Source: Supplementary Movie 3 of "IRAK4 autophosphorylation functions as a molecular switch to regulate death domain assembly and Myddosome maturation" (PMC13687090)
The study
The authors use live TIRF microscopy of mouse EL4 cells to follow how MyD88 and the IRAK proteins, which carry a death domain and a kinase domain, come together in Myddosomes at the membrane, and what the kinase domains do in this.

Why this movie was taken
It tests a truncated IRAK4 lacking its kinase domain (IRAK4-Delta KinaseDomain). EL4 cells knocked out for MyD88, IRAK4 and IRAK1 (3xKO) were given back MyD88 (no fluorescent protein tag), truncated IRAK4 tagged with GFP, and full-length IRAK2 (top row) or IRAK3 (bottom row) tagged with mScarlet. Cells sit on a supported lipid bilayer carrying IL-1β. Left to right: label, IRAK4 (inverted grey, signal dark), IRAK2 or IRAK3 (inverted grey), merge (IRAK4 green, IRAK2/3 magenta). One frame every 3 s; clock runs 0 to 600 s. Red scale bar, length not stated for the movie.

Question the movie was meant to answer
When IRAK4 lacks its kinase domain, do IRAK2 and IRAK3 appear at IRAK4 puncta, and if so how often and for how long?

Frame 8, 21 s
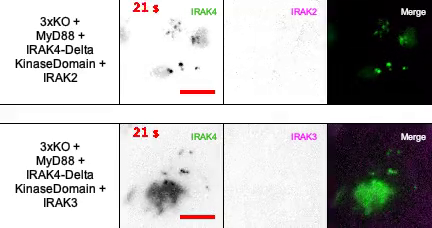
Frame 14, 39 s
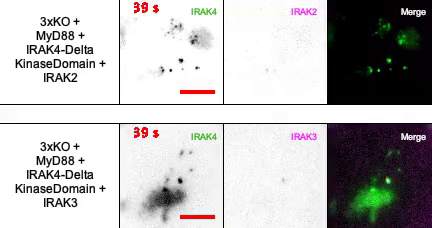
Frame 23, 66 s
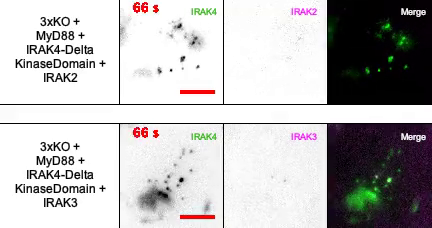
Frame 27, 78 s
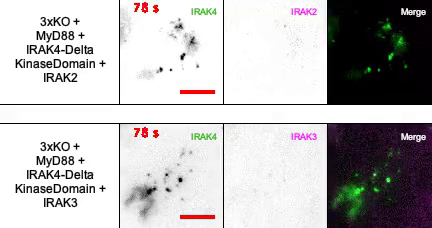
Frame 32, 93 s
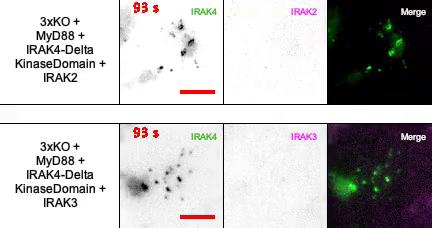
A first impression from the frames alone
A cluster switches from inward transport to arrest and then marks almost the same spot for over nine minutes. Seen: the punctum is far out at 21 s, has moved inward by 33 s, and from then a faint punctum recurs at nearly the same place at 39, 78, 165, 255, 393, 444, 564 and 600 s. The cell meanwhile retracts, swings round, returns and leaves. Its brightness rises and falls, but its position hardly changes. It is also the far end of the 'loose diagonal row' at 600 s, and that row closely retraces one already present at 444-474 s and 564 s. This weakens the idea that the row is newly nucleated. Inference: a moving assembly can engage a long-lived anchor, perhaps through many receptors bound to IL-1β or immobile bilayer ligand, and later brightness changes report membrane height or IRAK4 turnover. Notes 17 and 18 treated these puncta as possibly new.

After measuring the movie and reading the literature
Receptor cluster swings in, then stays put
In one cell, a small cluster of an immune signalling protein moved inward in about 12 seconds and then stayed within a few tenths of a micrometre of one spot for over nine minutes while the cell body came and went, late on joined by a faint line to a neighbouring cluster.

EL4 cells on an IL-1 bilayer gather receptor, MyD88 and IRAK4 into puncta. The first reader saw one truncated-IRAK4 punctum arrive, stop, and mark a place for over nine minutes. For this one punctum in one cell, that holds. What holds it cannot be tested: IL-1 and membrane are not shown.

At 0-18 s a bright curved strand carrying puncta sweeps inward. The punctum follows, from (87,63) at 21 s to (71,45) at 33 s, about 0.3 um/s if video pixels are camera pixels. It is then found in 189 of 190 frames with a median step of 0.29 px and a net shift of about 2 px, partly common drift. It is one persistent spot, not a recurring one. The weakest stretch is 147-207 s, when the cell covers the site and the fitted position wanders by up to 3 px; a swap with an adjacent spot is possible there.

The final diagonal row is mostly inherited: four of five sites from 444-477 s are still used at 570-603 s, two of them intermittently, and one is lost. New nucleation is not needed.

The first reading also missed that a different punctum sat at the same place at 12-18 s and left, and that the site was at background at 24-27 s. Stopping there need not be permanent. The place may have been special, or two puncta may have followed one fibre.

I favour a thin strand of cell left stuck at a receptor contact (about 65%). A faint line joins the punctum to its neighbour in all three late windows tested, above every random empty line; the line towards the top punctum is absent. One other control pair reached +2.4 in the last window, so blur contributes something. That the line is membrane is inference. Brightness changes are not shared with neighbours, but membrane height, exchange and bleaching cannot be told apart.

Repetition is limited. Only one of three isolated static puncta here was seen arriving. In one of four other movies, with full-length IRAK4, an isolated punctum drifts slowly and then stays put for minutes; staying put is thus not peculiar to truncated IRAK4. Automatic counts of the full sequence matched time-reversed counts and failed their positive control.

The passages read in the paper do not describe the event, though Supplementary Figs 1 and 2 show puncta that move and then run level; main Fig. 2 could not be opened. The same laboratory earlier reported mobile, coalescing, highly stable puncta and protrusion-confined contacts. This is a documented example of known behaviour, with an untested anchor.

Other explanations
1. Immobile IL-1 or bilayer defect at the spot (about 17%; may coexist with a strand). For: two puncta used it within about 1 px. Against: authors checked bilayer mobility and uniformity; one coincidence may just be a shared fibre path. Test (IL-1 image, FRAP) cannot be run.
2. Detached membrane fragment, migrasome- or ectosome-like (about 10%). For: it outlasts departure of the body. Against: late line to a neighbour; brightness peaks at 261-318 s rather than only declining.
3. Serial replacement by different puncta after 33 s (about 6%). For: steps of 2-3.3 px and wandering fits at 147-207 s with the cell on the site; replacement did happen before 33 s. Against: 189/190 detection.
4. Fixed debris or camera defect (about 2%). Against: background at 24-27 s, arrival by motion.
A free bilayer-bound cluster is unlikely given a median 0.29 px step at 3 s intervals (inference).
Brightness: local membrane height, IRAK4 exchange and bleaching cannot be separated; whole-field focus or laser change is disfavoured.

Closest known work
PMC10561168 (opened in passages), nearest: same lab and cell type. MyD88 puncta move and coalesce, many clusters are highly stable, some are thought to sit in separate membrane protrusions, and barriers to IL-1 confine them. Left as new: one truncated-IRAK4 punctum followed from fast inward motion to a nine-minute stop away from the footprint, with a faint line to its neighbour.
PMC8105725 (opened in passages): mobile MyD88 puncta form at IL-1 microclusters and coalesce; arrest is not treated in passages read.
PMC12993941 (not opened, abstract only): immobile ICAM1 stops TCR cluster centralisation; different receptor.
PMC9950420 (not opened, abstract only): swellings on retraction fibres; no Myddosomes.
PMC6748831 (not opened, abstract only): T cells shed receptor-rich ectosomes onto bilayers; detached.

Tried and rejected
Automatic search for fast-then-arrest tracks: the first version missed the known punctum; the revised one gave 6 forward v 4 reversed in this movie and 7 v 7 in the others and still did not clearly report this punctum. It failed its positive control, so no frequency claim is made either way. Persistent-site counts beat a block-shift null but are inflated in crowded footprints; used only as a guide. Whole-field flicker as cause of brightness changes: not supported. Fixed debris: rejected. Late line as an artefact of any two bright spots: mostly not supported, but one control pair reached +2.4.

